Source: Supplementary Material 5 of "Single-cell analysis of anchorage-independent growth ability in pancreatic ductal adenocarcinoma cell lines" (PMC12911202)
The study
The authors culture eight human pancreatic ductal adenocarcinoma (PDAC) cell lines, five epithelial-type (PK-8, PK-45P, PK-59, PK-1, T3M-4) and three mesenchymal-type (PANC-1, KP4, MIA PaCa-2), as isolated single cells without attachment, and follow each cell by time-lapse imaging.

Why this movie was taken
It appears to be the time-lapse of one of these lines; neither caption nor frames say which. Cells sit in a Sievewell slide, whose microwells are 50 µm in diameter and depth, have holes at the bottom and are coated with MPC polymer to prevent attachment. Wells share medium, but their walls separate the cells. Single panel, greyscale transmitted-light view, 10x objective; no marker or treatment is mentioned. Images were taken every 15 min; the printed clock runs from 0h00m to 61h00m. No scale bar. For scoring, wells that a cell left or another cell entered were excluded.

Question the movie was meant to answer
What does each single cell do over about 60 h without attachment, and does the number of cells in its well change?

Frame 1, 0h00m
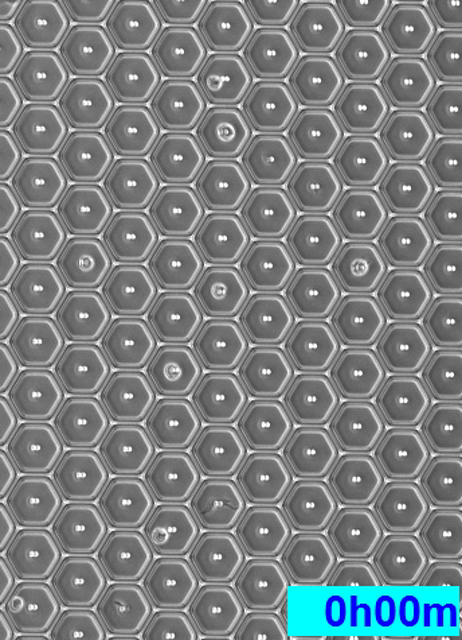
Human pancreatic cancer cells are beginning life here without anything to hold. In culture dishes, carcinoma cells grip matrix through integrins, and focal adhesion kinase, Src, ERK and Akt signalling then supports spreading, cyclin D1 expression and survival. In normal epithelia, losing that grip usually stops the cycle or triggers anoikis, a detachment-induced apoptosis. PDAC lines commonly carry activated KRAS, which can partly replace these signals, though cells of one line may still differ in how well they manage. The MPC polymer denies them adsorbed protein to bind, and the walls keep them from the cell–cell contacts that help clusters survive, while the shared medium still allows soluble signals to pass. The experiment therefore asks whether each cell divides, persists undivided or dies.

At 0h00m, about eight wells hold what looks like one cell each, and most are empty. Every cell is rounded, roughly 15–20 µm judging by the 50 µm wells, with no lamella or spreading, as expected when cortical tension is unopposed by adhesion. Some rest over the paired bright spots, probably the bottom holes, and others lie to one side. Bright, intact outlines suggest most are alive, but rounding alone cannot distinguish interphase from mitosis, or reveal the line's epithelial or mesenchymal type.

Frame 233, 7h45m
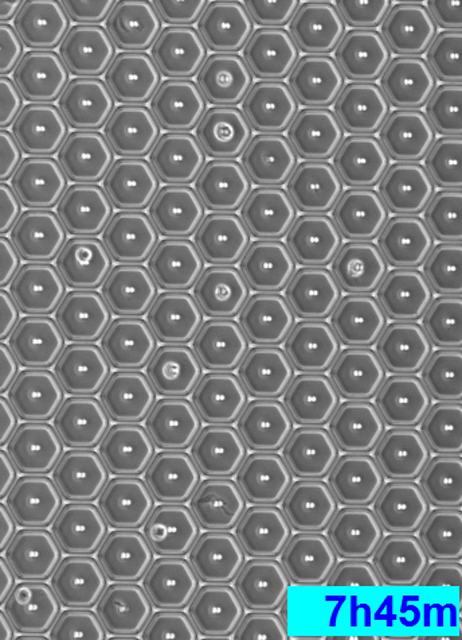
All eight cells have come through nearly eight hours of detachment intact and single: none has divided, fragmented or shrunk visibly, and each is still in its own well. Their bright, rounded edges argue against early lysis or advanced apoptosis, although biochemical commitment to either could not be seen here. In some normal epithelial cells, anoikis is already apparent within this time, so these cells may have some survival signalling that does not need adhesion, but slower death remains possible. The lack of division says little yet: if the line cycles in about 24–36 h, only about two of eight unsynchronised cells would be expected to divide by now, and detachment may also delay G1.

Several cells shift within their wells, one settling over the holes and another wandering beside them, without spreading. Debris in a nearby well shifts too, so fluid motion or handling probably moves them, rather than crawling, though small blebs could contribute.

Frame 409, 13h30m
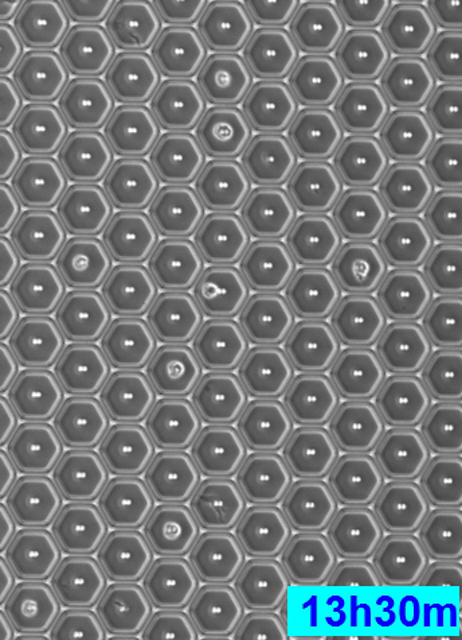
One detached cancer cell, the largest at 7h45m, has entered cytokinesis without attachment, but its daughters may not have separated for good. It is one round cell at 8h00m and two touching round lobes by 8h15m; these draw together by 9h45m, form one elongated body at 10h30m, and from about 11h45m sit within a single round outline that persists. It was already about 19–20 µm wide at 0h00m, against 16–18 µm for its measured neighbours, so it had probably grown close to division size before detachment rather than just swelling for mitosis. In detached fibroblasts, cytokinesis stalls just before abscission, yet septins usually keep the furrow from regressing, and oncogenic Ras can let abscission finish (PMC6702736). Two daughters compacted or stacked along the viewing axis are therefore likelier than a furrow that regressed to leave a binucleate cell, but nuclei are not resolved, so the final cell number is uncertain.

The other seven cells remain single and intact. The cell in the rightmost occupied well shows small projections that come and go from about 8h00m, perhaps by blebbing, which alone does not mean death. The remainder mostly shift within their wells.

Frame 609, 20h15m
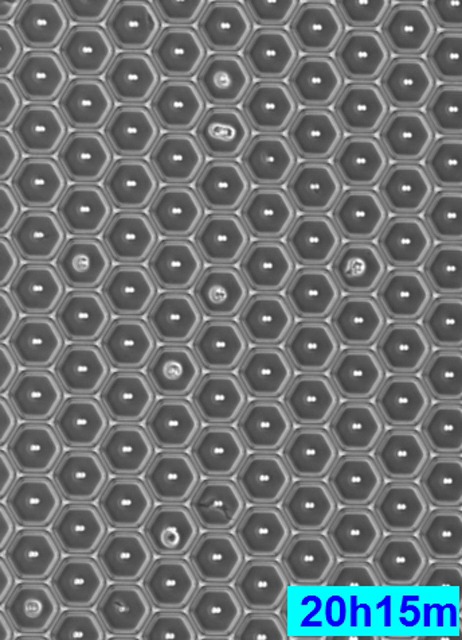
The dividing cell now looks more like a pair of daughters that stay stuck together than one cell whose furrow regressed. Its single round outline lengthens from 14h30m and is clearly two-lobed by 15h45m. The lobes then turn together through several orientations, with a waist at 18h00m, and lie in one smooth elongated outline at 20h15m. The earlier round form was therefore probably the pair compacted or seen end-on. Cadherin adhesion or an unsevered intercellular bridge could hold them together; in detached fibroblasts such a bridge outlasts its midbody, held by septins (PMC5823655). A binucleate cell changing shape remains possible, as nuclei are unresolved.

The rightmost cell keeps an uneven edge, with small projections appearing on different sides. This fits reversible cortical blebbing, although clinging debris could contribute; it has not broken up.

The other six cells remain single after 20 hours, so detached survival is outpacing proliferation. The lower-central cell has shifted off the holes by 20h15m and shows a bright rim around a dark centre. The central cell looked similar when displaced at 13h30m and then recovered, so this need not mean mitosis or death.

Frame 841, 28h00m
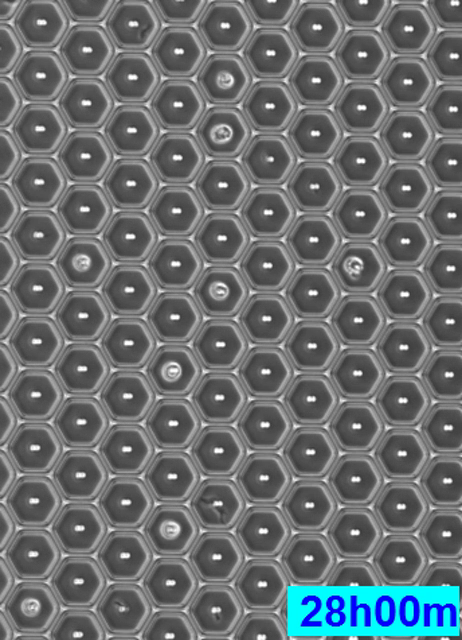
The divided cell's products behave like two daughters bound together and tumbling as one body. They look elongated and two-lobed at 22h45m and 25h30m, but round at 21h30m, 24h00m and 28h00m. Such repeated switching fits a doublet turning between side-on and end-on views better than repeated furrowing, although a deformable binucleate cell is not excluded. The daughters probably stay joined by cell–cell adhesion or an unsevered bridge; neither shows signs of a second division.

The other seven cells remain single. If the cycle is 24–36 h, most of the eight should have divided by 28 hours, so one division now suggests real delay, perhaps G1 arrest from weak integrin support for cyclin D1. Recovery from seeding or a slow-cycling line could also explain it.

The rightmost cell still has an uneven, changing edge without fragmenting. The lower-central cell's dark-centred look came and went with its position, so it signalled neither mitosis nor death.

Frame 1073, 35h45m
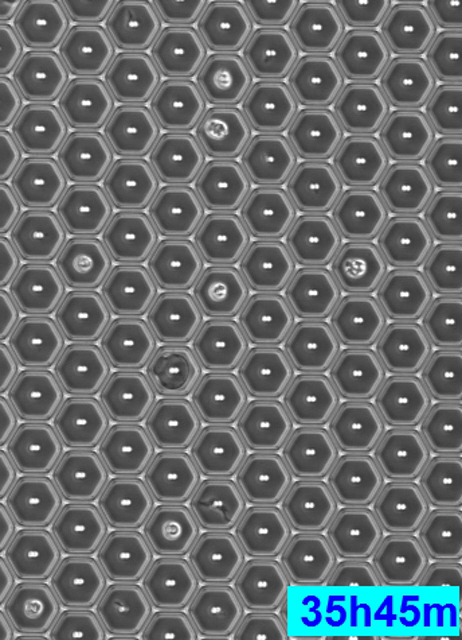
The cell just below the central one loses its compact, refractile body in under an hour, which looks more like swelling death than spreading. It widens from about 20 µm at 28h00m to 23 µm at 31h00m. Between 31h15m and 32h00m its bright body gives way to a clear, dark interior inside a smooth, round rim about 32 µm across. Such even, rapid expansion with loss of optical density fits water entering as ion control and membrane integrity fail. From 33h00m the margin becomes lobed, and by 35h45m the pale body is about 35 µm wide. A coating defect could instead have let integrins engage and Rac-driven protrusion flatten the cell, but spreading usually advances unevenly and leaves a thick nuclear centre, which is not seen here. Without a viability dye, attachment is not strictly excluded; if it occurred, the cell would no longer test anchorage-independent growth.

The presumed daughters show a clear waist at 33h00m, then compact again, supporting a tumbling doublet. The rightmost cell's edge smooths around 33h00m, but its interior looks lumpy at 35h45m, perhaps from blebs or vacuoles; division is not established. The other five cells remain single.

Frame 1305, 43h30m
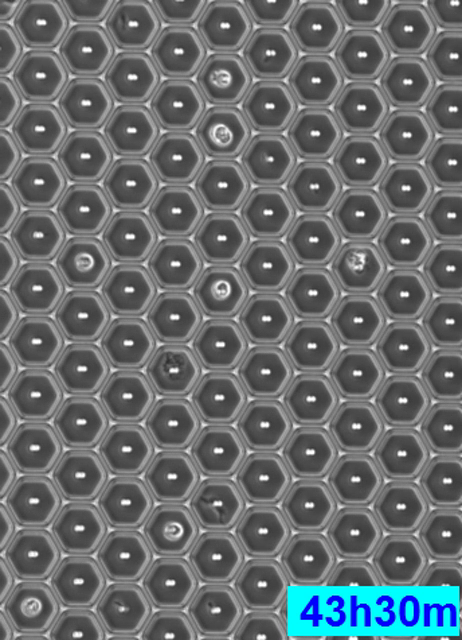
Two of the eight cells now appear to be dying, by different routes. The swollen cell keeps enlarging until it is about 40 µm wide and nearly fills its well at 40h00m, then collapses within one 15-minute interval, by 40h15m, into a crumpled granular remnant that never regains a bright edge. A sudden collapse after some eight hours of expansion fits a distended envelope finally rupturing; a live, spread cell letting go would be expected to round up.

The rightmost cell, long uneven-edged, throws out large lumps and elongates between 37h45m and 39h00m, becomes large, round and granular by 39h30m, clears briefly inside a bright rim around 40h30m, then turns ragged by 42h00m and is a lumpy cluster at 43h30m. This resembles apoptotic fragmentation, perhaps late anoikis with caspase-driven ROCK blebbing, or secondary necrosis; severe blebbing or a failed mitosis could look similar, and without a death or chromatin marker none is certain. The lumps should not be counted as daughters.

The presumed daughters separate into clear lobes at 38h15m, 39h30m and 42h00m but remain joined. The other five cells persist undivided, so one line's cells are diverging: one division, two probable deaths, five non-dividing survivors.

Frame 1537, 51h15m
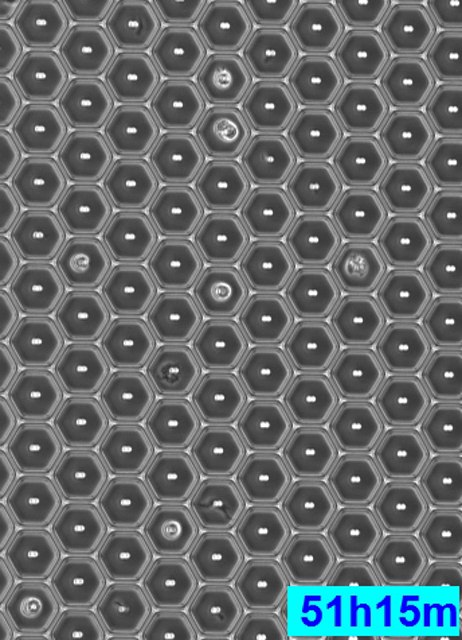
The presumed daughters still travel as one bound pair, and nearly 43 hours after their division neither has clearly divided again. Two lobes with a waist show at 44h45m, 47h15m and 49h45m, the axis turns between them, and the compact view returns at 48h30m and 51h15m. In long-axis views the pair now reaches about 36 µm, against about 32 µm in its first day, so it has probably grown. The undivided survivors grow too, most from about 17 to nearly 20 µm since the start, although slow focus change may add a little. Detachment therefore probably restrains division more than growth, even with a sister for contact; in other tumour cells, p21-arrested cells likewise keep enlarging (PMC2815749).

The rightmost cell stays granular and lumpy, never recovering a smooth bright edge. By 51h15m its lumps form a rounder, low-contrast mass rather than dispersing, which suggests swelling and secondary necrosis of apoptotic debris, though severe blebbing is not excluded. The collapsed ghost remains dark and inert, supporting death.

Five cells persist undivided; the uppermost's small projections come and go, fitting reversible blebbing.

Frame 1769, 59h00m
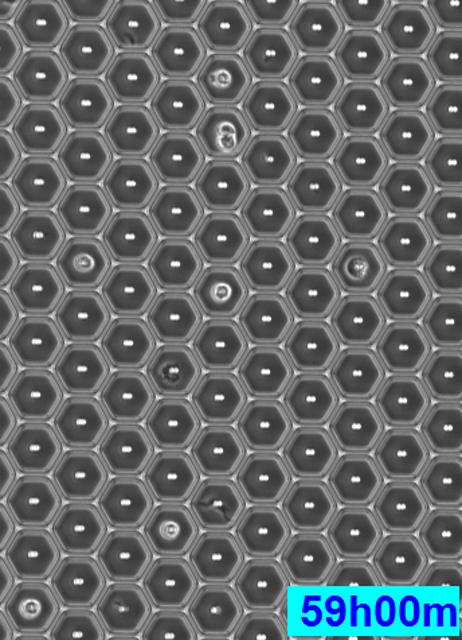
The rightmost cell now looks dead. Its pale, lumpy mass darkens from about 54h30m, and by 55h00m–59h00m a granular clump sits to one side within a clear, round envelope about 25 µm wide, against about 18 µm when the cell was intact. A distended envelope around shrunken contents fits membrane failure with swelling, as in secondary necrosis after apoptosis. The earlier ghost stays dark and inert.

The presumed daughters remain one joined pair: two distinct lobes at 52h30m, a more compact body at 56h30m, then two lobes again at 59h00m on a different axis. Two separately rimmed lobes make a single binucleate cell less likely, and no third lobe appears, so neither daughter has visibly divided in about 50 hours. In suspended cells that lack G1 control, unsevered pairs can go on to form four lobes (PMC3741384), so here the next cycle itself, not only separation, seems to be held back.

The other five cells stay single and bright-edged; the uppermost repeatedly puts out and withdraws small projections, probably blebs. In these eight wells, detachment has thus permitted prolonged survival more readily than proliferation, though arrest and very slow cycling cannot be distinguished without a cycle marker.

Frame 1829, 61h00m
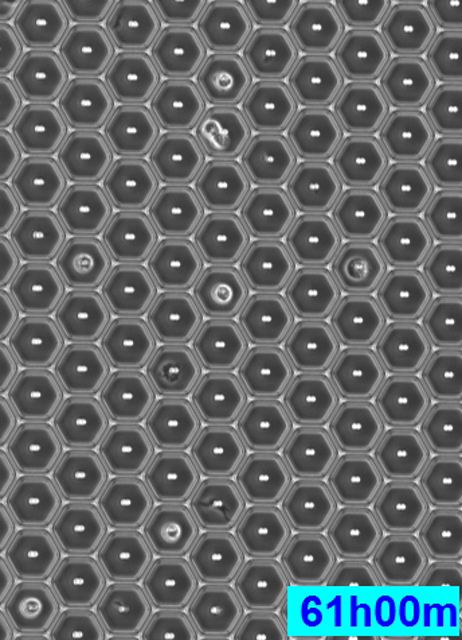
The presumed daughters end the recording as one joined pair. Their long axis tilts between 59h30m and 60h00m, the body bends slightly by 60h15m, and a waist still separates two lobes at 61h00m. Lobes that swing together and keep their bond point to cell–cell adhesion or an unsevered bridge, although unresolved nuclei still leave the binucleate alternative open. No third lobe appears, so neither daughter has visibly re-divided.

The uppermost cell has withdrawn its projection and is nearly round again, supporting reversible blebbing. The central cell slips aside at 60h30m and is back over the holes by 61h00m. Most undivided survivors now measure about 20–21 µm, as wide as the dividing cell was just before it cleaved, so reaching that size has not been enough to trigger division. The two presumed dead cells show no recovery.

Over 61 hours, one of eight cells probably became two, two probably died and five persisted undivided. Anchorage-independent survival, with slow growth, thus exceeded proliferation here, but eight cells cannot give the line's rate or show why individuals differed.

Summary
Cancer cells denied a surface lose integrin signals that normally support cyclin D1 expression and survival. Oncogenic KRAS, common in PDAC, can partly replace them. Here, eight isolated cells stay rounded, as expected when cortical tension meets no adhesive pull, yet their fates diverge. One, the widest at the start, cleaves by 8h15m. Its presumed daughters look like one round body from about 11h45m but later alternate between compact and two-lobed views, consistent with a joined pair tumbling, and are clearly two-lobed at 61h00m. Neither visibly divides again.

A second cell loses its bright body from 31h15m, balloons into a pale ghost that nearly fills its well by 40h00m, and collapses into a crumpled remnant by 40h15m, probably by rupture. A third, with projections from about 8h00m, turns granular near 40h and lumpy by 43h30m; from 55h00m a clump sits in a distended, clear envelope, resembling apoptosis followed by secondary necrosis. The other five remain single and bright-edged to 61h00m, and most widen by about a fifth. Detachment therefore permits survival and slow growth more readily than proliferation.

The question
The movie answers this partly. Of eight single cells, one probably became two, two probably died and five remained single, so cell number rose in one well and live cell number fell in two. The two-lobed body at 61h00m, with the cleavage at 8h15m, supports division, although unresolved nuclei leave a binucleate cell possible. The frames at 32h00m, 40h00m and 40h15m show the ghost swelling and collapsing, and those at 43h30m and 59h00m the decline of the rightmost cell. The survivors are clear by comparing 0h00m with 61h00m. I saw no cell cross between wells. The line is unidentified, viability is unmarked, and eight cells cannot give its growth rate.

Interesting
First, growth and division come apart. The only divider was 19–20 µm wide from the start, so it may have passed the G1 restriction point while attached. Most survivors slowly reach 20–21 µm without dividing, so size alone is not what they lack; other arrested tumour cells also keep enlarging (PMC2815749). Confidence is moderate for the growth, since focus may drift, and low for the cause, from one division. FUCCI imaging from before detachment, EdU labelling, dry-mass imaging, and replating survivors on fibronectin would separate prior commitment, arrest, slow cycling and swelling.

Second, the daughters remain joined for about 52 hours. Cadherins or an unsevered bridge could hold them. In detached fibroblasts the midbody proteins MKLP1 and CEP55 vanish within hours while septins keep the bridge (PMC5823655), so missing midbody stain would not prove separation. I am fairly confident they form a bound pair, but not of the mechanism. Nuclear and membrane labels would exclude a binucleate cell; septin staining, photobleaching one lobe to test for shared cytoplasm, and an E-cadherin-blocking antibody would distinguish the two bonds.

Third, two deaths begin differently: one smooth cell balloons directly, the other blebs and becomes lumpy for hours before it too ends with a distended, clear envelope. Detached cells of one line may start on different programmes, such as primary lytic death and anoikis, and share a lytic ending. I am moderately sure the forms differ, less sure of the pathways. Propidium iodide with a caspase-3 reporter, plus caspase, RIPK1 or ferroptosis inhibitors, would test this.

